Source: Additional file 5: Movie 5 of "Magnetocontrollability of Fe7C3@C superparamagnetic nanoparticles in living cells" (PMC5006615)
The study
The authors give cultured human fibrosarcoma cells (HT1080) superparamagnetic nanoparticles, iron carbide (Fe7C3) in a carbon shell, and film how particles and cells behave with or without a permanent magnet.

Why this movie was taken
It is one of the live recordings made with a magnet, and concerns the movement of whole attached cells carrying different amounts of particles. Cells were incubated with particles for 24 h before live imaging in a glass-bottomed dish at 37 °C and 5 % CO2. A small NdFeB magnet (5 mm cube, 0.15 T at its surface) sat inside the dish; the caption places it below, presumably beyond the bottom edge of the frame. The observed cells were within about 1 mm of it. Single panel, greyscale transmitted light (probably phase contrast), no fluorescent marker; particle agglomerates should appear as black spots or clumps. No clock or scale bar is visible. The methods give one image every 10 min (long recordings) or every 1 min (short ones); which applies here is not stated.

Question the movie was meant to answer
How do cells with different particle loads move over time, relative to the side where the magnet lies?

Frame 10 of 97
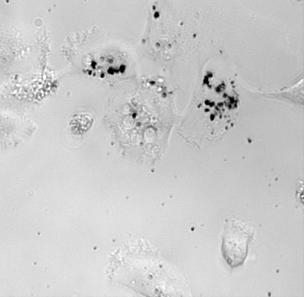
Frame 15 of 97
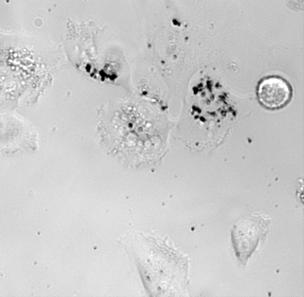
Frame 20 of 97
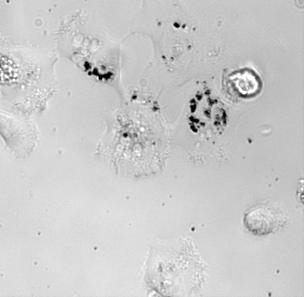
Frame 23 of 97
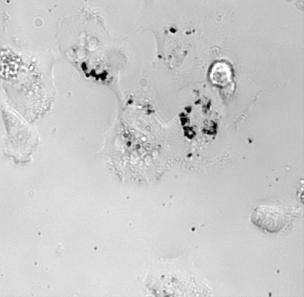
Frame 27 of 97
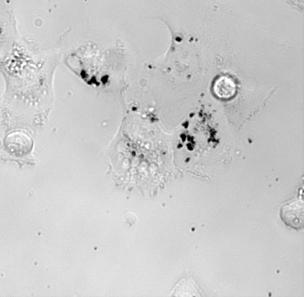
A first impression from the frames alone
A counterexample in the same field: the upper cell carries its largest particle clump on the side away from the magnet for about 65 frames. Seen: a compact black clump, often with one or two smaller satellites, stays at the far-from-magnet border of this cell. It shifts when the cell shifts (sideways around 11-14, then right and magnetward over 40-75) but does not cross to the magnet side. My notes stressed that cargo settles on the magnet-facing side of the other loaded cell and the central cell, and overlooked this cell. Inference: if the clump is internal, geometry, adhesions or polarity can hold even a compact load against the pull for hours at the likely 10 min interval. If it is stuck outside on the rear membrane, external and internal particles behave differently. Either way, the 'cargo goes magnetward' reading is weaker, and one should ask which compartments are free to move.

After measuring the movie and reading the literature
One particle clump stays away from the magnet
In one moving cancer cell beside a magnet, the largest clump of magnetic particles stayed on the side of the nucleus facing away from the magnet for about ten hours; why it stayed was not tested, but the cell holding it against a weak pull is the most ordinary explanation.

The cause is untested: neither the clump's depth nor its attachment can be read from transmitted light. What is seen concerns one clump in one cell.

The paper says loaded cells gather particles on the side facing a magnet. In Movie 5 one lightly loaded cell does not do so with its largest clump. It was followed in every frame from 13 to 74 at nearly constant size; the link from 12 to 13 is likely, not certain. It lies on the far side of the nuclear region in 16 of 16 frames marked by eye, and in 63 of 63 frames once the marks are interpolated. It follows the cell, even 18 px away from the magnet between 31 and 43, while a glass speck stays put. The timing of a neighbour's division implies about 10 min per frame, so about 10 h.

I first thought the cell's smaller dots lay magnet-ward. Counting says otherwise: 42 far, 27 near. This cell's cargo as a whole is not collected toward the magnet, so there is no evidence that the clump is treated differently. In one rounded neighbour particles do lie magnet-ward, but only two frames gave clean masks.

Other movies are mixed. In Movie 4, one heavily loaded cell has its cargo above the cell centre in 7 of 7 usable frames from 16 to 46, yet on the magnet side at 77. Movie 3 shows magnet-side cargo, as do Figs 3, 5b and 6. Without a magnet, particles also sit by the nucleus and the rear edge. Far-side cargo is thus seen in 2 cells in the magnet movies, long-lasting in one.

The most ordinary explanation, about 70 % likely and inferred, is that cytoskeleton, motors, crowding and the nucleus hold cargo against a weak pull. Binding outside the cell is the main rival, about 15 %: some surface agglomerates shift within 5 min of adding a magnet, but a firmly bound one might not. It is also possible that little effective pull acts in this cell.

The authors already state that motility and cytoskeleton counteract the magnet and that active cells align less. They show no far-side clump in the figures viewed. The nearest other paper opened, PMC9043121, has particles that stop or never move over seconds. What is new is only a tracked example lasting hours. The first reader's observation stands; the caution against a blanket rule is fair; the inside-or-outside question and any rule about compartments remain open.

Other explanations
(a) Firmly bound outside, on the dorsal or rear membrane: about 15 %. For: enters along the trailing side, near the far border; membrane-immobilised particles are reported elsewhere. Against: Fig. 4 shows some surface agglomerates displaced within 5 min; a firmly bound one could still stay. (b) Chance plus no effective pull in this cell (position simply random or set by polarity, as in no-magnet cells): about 7 %. For: far-side excess of small dots, similar places without a magnet. Against: the dividing neighbour suggests a working field (2 frames only). (c) Weakly magnetic or not particles: about 4 %; untestable here. (d) Local pull not simply 'down': about 4 %; against it, the neighbour and caption. (e) Glass, other cell, or tracking error: under 3 %; co-movement in 13-74 excludes glass; 12-13 is the doubtful link.

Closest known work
Nearest: PMC5006615 (source, opened): states that motility and cytoskeleton counteract the pull. Left as new: one tracked example, about 10 h on the far side, within the authors' own movie. PMC9043121 (opened, Fig. 5 text): with about 0.2 T, some particles immobilised at the membrane and intracellular ones stop after seconds, attributed to intracellular structures; differs in seconds versus hours, cell type, liposome delivery. PMC2850365 (passages): magnetic endosomes, motor forces averaging about 20 pN. PMC12155149 (passages): aggregates align with field lines; cells respond mainly by migrating. PMC7555211 (passages): micromagnets do draw loaded endosomes to the membrane, the opposite outcome. PMC9965334 (passages): needle manipulation and viscosity, no matching case.

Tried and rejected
My first wording, that smaller dots lie magnet-ward, came from looking; the count gave 42 far and 27 near, so it is withdrawn, and with it selective sorting of cargo within the cell. Movie 4 frame 77 went against far-side cargo. A nearest-spot track run back from 15 switched to a satellite at 12-13 and was relinked by hand. Only one glass speck served as drift check (frames 1-50); two further specks gave no usable track. Mitotic masks failed at 60 and merged at 62-63. A vesicle-like crescent beside the clump could be halo or focus. No force estimate: packing and gradient unknown. Seven searches were made; none returned a paper on long far-side retention, weak evidence of absence. Not run: the same nucleus-relative measure in the other loaded cells of Movie 5.

